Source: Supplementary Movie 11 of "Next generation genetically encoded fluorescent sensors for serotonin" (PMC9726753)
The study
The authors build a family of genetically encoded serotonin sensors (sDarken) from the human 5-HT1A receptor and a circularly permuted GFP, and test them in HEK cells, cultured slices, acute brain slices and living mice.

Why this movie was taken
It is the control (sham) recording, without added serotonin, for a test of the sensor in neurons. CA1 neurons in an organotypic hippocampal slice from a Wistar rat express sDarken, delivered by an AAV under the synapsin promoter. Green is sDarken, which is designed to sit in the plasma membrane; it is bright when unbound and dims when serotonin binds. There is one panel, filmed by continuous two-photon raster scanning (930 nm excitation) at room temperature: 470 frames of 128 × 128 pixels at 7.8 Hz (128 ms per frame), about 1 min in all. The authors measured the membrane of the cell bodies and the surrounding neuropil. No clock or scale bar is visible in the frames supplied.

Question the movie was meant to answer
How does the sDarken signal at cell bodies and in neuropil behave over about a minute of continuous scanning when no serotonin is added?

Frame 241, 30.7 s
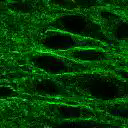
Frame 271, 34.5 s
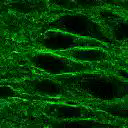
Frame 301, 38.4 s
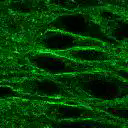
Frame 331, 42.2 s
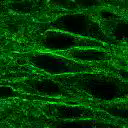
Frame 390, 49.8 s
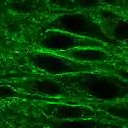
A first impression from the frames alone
A small, rounded sensor-free profile with a thin rim becomes visible in the neuropil midway through the sham. Seen: from 0 to about 29 s this patch is grainy neuropil crossed by a short bright segment, with no clear hole. Around 30.7-34.5 s a small dark oval emerges, partly enclosed by a thin brighter rim. It is recognisable at 35.9, 37.6, 42.2, 42.9, 44.5, 46.2, 48.0 and 49.6 s and more weakly afterwards; at 38.4 s it is indistinct. It is much smaller than the neighbouring nuclei, roughly a quarter to a third of their length. It appears in frames on both sides of several compression refreshes, unlike the nuclear-profile changes in the notes, which reverted. The soma beside it does not visibly shift or dim. Inference: a neurite could be swelling focally (a bead or vacuole whose membrane carries the sensor and whose lumen does not), or an unlabelled process, such as a microglial or astrocyte process or bulb, could be pushing neurites aside. Slight local focus drift exposing an existing gap is also possible. Loss of sensor brightness alone would not readily make a rim. The earlier notes treat neuropil gaps as transient and do not explain this one. If real, it is a local structural change that could be misread as local serotonin binding.

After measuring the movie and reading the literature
Dark neuropil patch was there all along
A small dark oval that seemed to form beside a neuron halfway through a serotonin-free control recording was already there in the first four seconds and did not measurably deepen; only its lower edge changed slowly, most likely through drift.

The first reader saw a small dark oval with a thin rim form in the neuropil beside the middle soma about 30 s into the serotonin-free control, and suggested a swelling neurite, an invading glial process or focus drift. What would settle depth and identity (z-stack, raw recording, lower laser power, glial label) is not available.

The oval is real; its appearance is not. It is darker than its surroundings to a degree reached by at most 2% of 348 other neuropil positions in 16 of 16 time blocks, the first included. Its contrast averages 0.408 before frame 241 and 0.419 after (p=0.72), a difference of 0.011 +/- 0.039. Filling the early oval by only 10% would have been detected. In all 470 frames contrast exceeds 0.25.

Two things probably made the impression. The file refreshes every 30 frames, and single-frame contrast jumps with the refreshes; the weakest stretch starts at frame 301, where the reader called the oval indistinct. And one thing does change: the bright segment under the oval fades while the piece to its right brightens, gradually, so the lower edge looks more enclosing. The area also rises from 31 to 35 pixels.

The image slides about two-thirds of a pixel over the minute. Movie 12, the serotonin run, shows the same field, with the oval in 7 of 7 blocks before serotonin. Both rim segments continue in the same directions there. Late change in the sham predicts how Movie 12 differs from the early sham: r=0.33 after local shift and blur terms are removed (null within 0.07), 13 of 16 tiles positive, 0.31 with the oval masked. Slow change is thus field-wide, which favours drift, probably partly axial; axial drift and the filming order are inferences. Against a wholly static patch, the oval is deeper in Movie 12 (0.48 against 0.41, p=0.012), though 8 of 36 neuropil minima deepened as much. Slow local remodelling is not excluded.

It is not serotonin binding: neither centre nor rim dims detectably in the sham, whereas real serotonin roughly halves rim brightness in this region.

What the gap is cannot be told; after serotonin it stays brighter than a nucleus.

The paper reports flat sham traces and does not mention the profile. Small structures changing with axial motion while somata look stable is documented, as are dark unlabelled profiles. Nothing new remains: ordinary anatomy, misread from compressed, drifting frames.

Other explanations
1. A new focal swelling or vacuole at about 30 s: about 0.02. For: area 31 to 35 px; deeper in Movie 12. Against: present in 16 of 16 blocks; a 10% change in depth would have been detected; width unchanged.

2. An unlabelled glial process pushing in at about 30 s: about 0.02. Same timing evidence against. A static unlabelled process stays possible as the identity of the gap.

3. Slow local remodelling of the bright neurite below the oval: about 0.1. For: the segments change monotonically. Against: similar slow change across 13 of 16 tiles and with the target masked. Not excluded without a z-stack.

4. Local serotonin binding or bleaching: about 0.01. Centre 48.5 to 46.9 (p=0.51), rim 81.9 to 80.9 (p=0.13). In Movie 12 serotonin drops the same rim from about 70 to 33 and centre from about 38 to 23, so the measure detects binding.

5. Compression alone, no drift: about 0.05. Explains frame-to-frame visibility, not the monotonic rim change.

Identity of the gap: cannot tell. After serotonin the oval (23.3) is dimmer than its rim (32.6) but brighter than a nucleus (4.0) and than neuropil to the lower left (16.3), which speaks against a clean empty lumen or a wholly unlabelled volume at this resolution.

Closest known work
Nearest: PMC7318612 (opened). Axial motion of a few microns brightens or dims structures below a micron while somata change little, and can mimic signals. Same: small structures alter while somata look stable. Differs: awake mice, calcium reporter, measured z; here slow drift, z only inferred.

PMC10570379 (opened) and PMC10902105 (opened): shadow imaging, unlabelled structures appear dark on a bright background; the former also mentions swelling and blebbing in laser lesions. Differs: extracellular dye there, neuronal membrane sensor here.

PMC12502544 (opened): dendritic beading after seizure-like activity; would be the precedent if swelling were real.

Left as new: nothing biological.

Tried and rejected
- Single-frame viewing gives the reader's impression at frames 281-336, but an outline is faintly visible at 89-148.
- Onset at 30 s: rejected by block means, per-frame trace, ranking against 348 positions and synthetic fill.
- Closed rim forming: sectors show redistribution along the lower side only.
- Duplicate or spliced frames: none; regular 30-frame keyframe jumps.
- Change map explained by lateral misregistration alone: rejected by tile-wise regression.
- Local serotonin dimming: rejected, Movie 12 as positive control.
- A check failed on an import and was rerun.

